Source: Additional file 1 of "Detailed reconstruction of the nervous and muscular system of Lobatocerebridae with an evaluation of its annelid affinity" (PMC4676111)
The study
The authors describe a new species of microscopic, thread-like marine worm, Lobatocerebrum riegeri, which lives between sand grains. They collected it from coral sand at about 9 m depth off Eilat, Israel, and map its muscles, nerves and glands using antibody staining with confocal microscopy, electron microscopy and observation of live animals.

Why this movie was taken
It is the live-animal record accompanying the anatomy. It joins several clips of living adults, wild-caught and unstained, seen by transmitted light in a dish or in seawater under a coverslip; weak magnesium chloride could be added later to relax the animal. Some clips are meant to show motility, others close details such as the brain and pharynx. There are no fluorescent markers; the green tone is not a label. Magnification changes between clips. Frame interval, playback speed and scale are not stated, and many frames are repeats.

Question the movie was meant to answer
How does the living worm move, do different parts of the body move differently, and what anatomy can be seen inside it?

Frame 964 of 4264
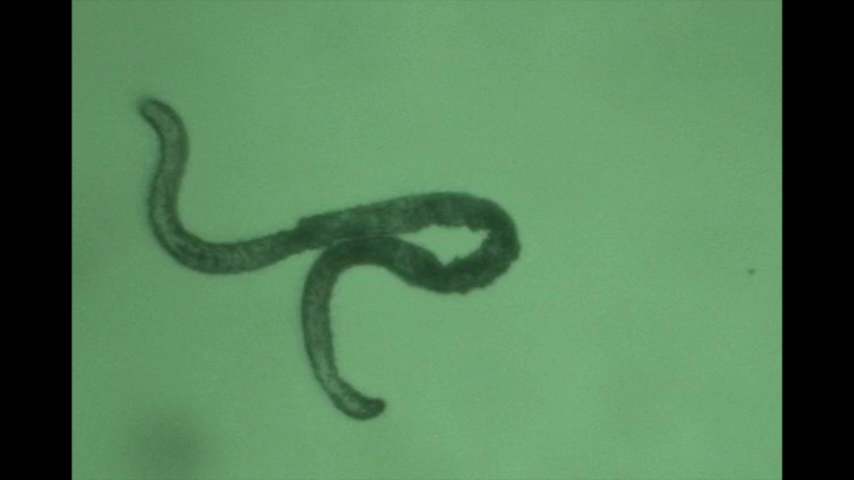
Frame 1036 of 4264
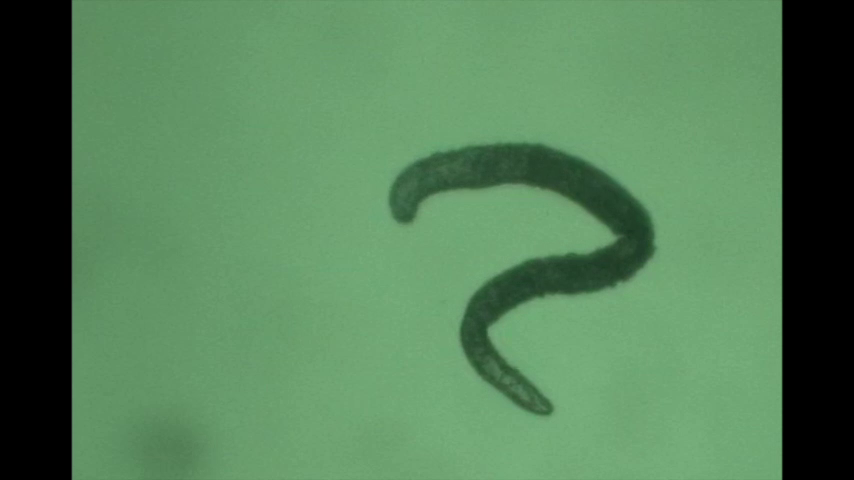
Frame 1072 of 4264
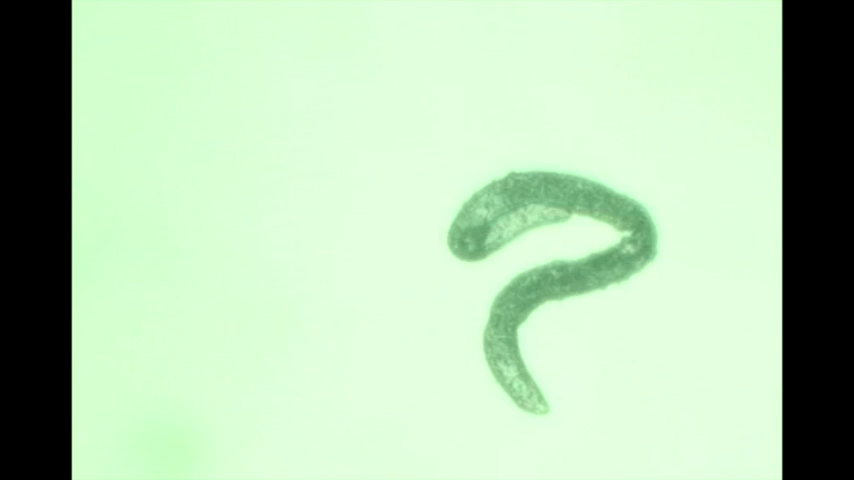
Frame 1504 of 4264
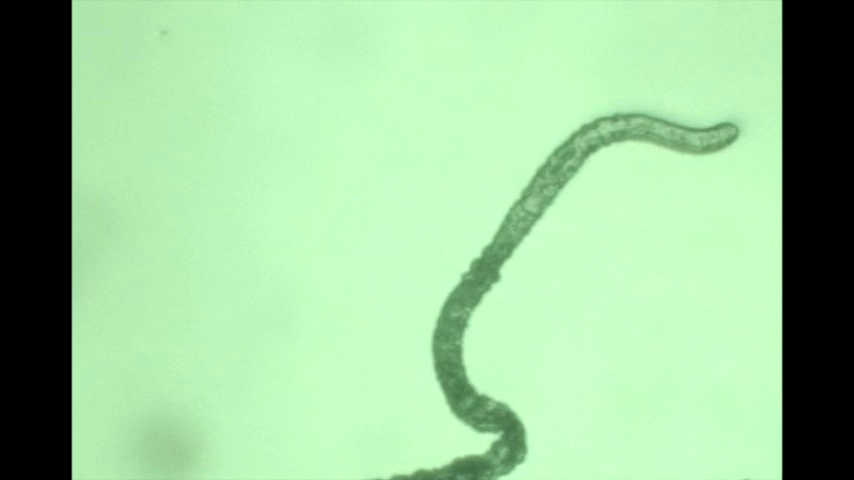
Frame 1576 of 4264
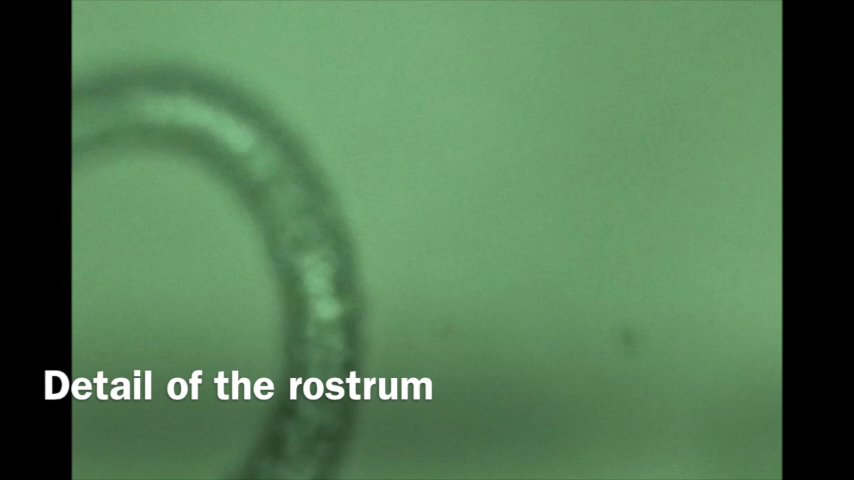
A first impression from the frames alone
An abrupt collar divides an extended front from a strongly shortened trunk, like a standing or travelling contraction border. Seen: a step in width and density marks where slender front meets dark trunk at frames 859, 964 and 980, as a wrinkled collar at 1345-1504, and as paired bulges at 1951-2073. It holds its form while the head in front swings. The notes record it moving back along the trunk and smoothing out during withdrawal. Known: soft worms can hold contracted and relaxed regions side by side. Inference: the muscle may have sharp on/off domains instead of a smooth gradient, letting the shortened trunk act as a stiff base for the searching head. The background predicts regional differences but not so sharp a border.

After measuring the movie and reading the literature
A worm's contraction collar mostly stays put
When this thread-like marine worm stretches its front end, a sharp wrinkled step separates it from the thicker trunk, and in the stretches that could be followed the step mostly stayed with the same tissue rather than travelling along the body like a wave.

Lobatocerebrum riegeri is a thread-like worm living between sand grains. In the movie the rear lies folded while the front searches. The first reader saw a sharp collar between slender front and thick trunk and asked whether it is a contraction border that stands or travels.

What cannot be settled comes first. The movie shows outlines and texture, not muscle activity, so on/off muscle domains, stiffness and cause are untested. The number of animals is unknown.

The collar is real. At frame 977 width rises from a 28-px waist to about 36 px within 20 px, less than one body width. A step was found in 19 of 22 traced low-magnification frames, and in the opening clip and close-ups.

Within the stretches tested, it mostly stays with its tissue. In close-up, skin texture ahead of the collar held its place within 7 px in 8 of 10 consecutive pairs; the other two could not be matched. During the one withdrawal analysed, texture at the dark border stayed within 9 px of it in 5 of 6 intervals; the sixth failed the test. The front shortened by half, the trunk by roughly a tenth, and the width step disappeared while a density step remained. A backward-travelling border was not seen.

Whether the address is the same in every bout is less certain. In 10 of 19 frames, before and after withdrawal, the step is 291-309 px from the head, but these are the well-extended frames; in 9 of 19 it is closer. Scaling to a body landmark leaves a spread of 1.49-2.23, and the opening clip places it at 42-44% of length in 5 of 5 frames, against 33-39%. Uneven stretch could explain this, but so could a border that resets between bouts.

The level is about five widths behind the pharynx, so it is not the rostrum/trunk muscle border of the paper, where ring complexes begin. The male gonopore in the paper's live worm lies at a similar level. That is inference from position; no gonopore is seen there.

The paper already reports that front and trunk contract independently and suggests ring muscles hold the trunk still. The passages read and Figs 1-3 and 5-9 show no such collar or its position; Fig. 4, brain nerves, was not opened. Planarians have a comparable body-level switch between elongation and contraction. What remains new is modest: a measured, sharp junction behind the pharynx that mostly moved with its tissue in one close-up bout and one withdrawal.

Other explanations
1. A contraction border that can stand at different levels or move between bouts (about 20%). For: ratio 1.49-2.23, 42-44% in the opening clip, and one failed withdrawal interval. Against: no slip beyond 7 px in 8 of 10 close-up pairs or beyond 9 px in 5 of 6 withdrawal intervals.

2. Permanent anatomy alone, such as gut contents, glands or diameter, with no local change in contraction (about 12%). For: the density step is present in withdrawn frames. Against: the width step and waist vanish on withdrawal, and the front halves while the trunk changes little.

3. Skin pleating at the edge of a trunk stuck to the glass (about 6% as sole cause, perhaps a contributor). For: the paper reports posterior attachment. Against: the recurring level. Adhesion was not measured.

4. Focus, overlap or exposure artefact (about 2%). Overlap affects some frames, but the step is clear without it in 977, 1401-1521 and 1913-2121.

The rostrum/trunk muscle border, where ring complexes begin at the pharynx, was considered as the anatomical site; the collar is about 5 widths behind the pharynx, so it does not coincide.

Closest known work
Nearest: PMC4676111 (source, opened in passages, with eight figures). Same animal and movie; it reports that front and trunk contract independently and proposes ring-muscle stabilisation. Left as new: a sharp step behind the pharynx, its measured position, and the evidence that it moves with its tissue within the bouts tested.

PMC11879593 (planarian Dugesia japonica, opened in passages): the response to local stimuli switches from elongation to contraction at a defined post-pharyngeal region. Same: a body-level boundary between elongating and contracting zones. Differs: evoked responses in a flatworm, and no standing collar described in the passages read.

PMC3704743 (Helminthope, opened in passages): an interstitial worm-like slug that sweeps its head, contracts and curls; no collar of this kind in the passages read.

PMC3492459 (tiny acorn worm, opened in passages): proboscis and collar are permanent body regions.

Six searches gave no report of this collar. Rieger's original Lobatocerebrum descriptions did not appear in these searches and were not read.

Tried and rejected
Tracings with a waypoint offset made false spurs and were redone (then 16). Scaling the step by the first density step came out largely against a strictly fixed address (ratio 1.49-2.23). The ratio of the two density steps during withdrawal is only loosely constant (0.54-0.71), partly because a mid-front step competes with the collar step; it is not used as proof. The opening clip gave 42-44% in 5 of 5 frames, which disagrees with 33-39% elsewhere. Patches 70 px behind the border matched no better than the control in 2 of 6 intervals (977/993 and 993/1001) and only weakly in some others, so the trunk side is less well tracked. Mouth and fifth gut sphincter are too far forward to be the site. High-magnification folds have no body landmark and were not counted.

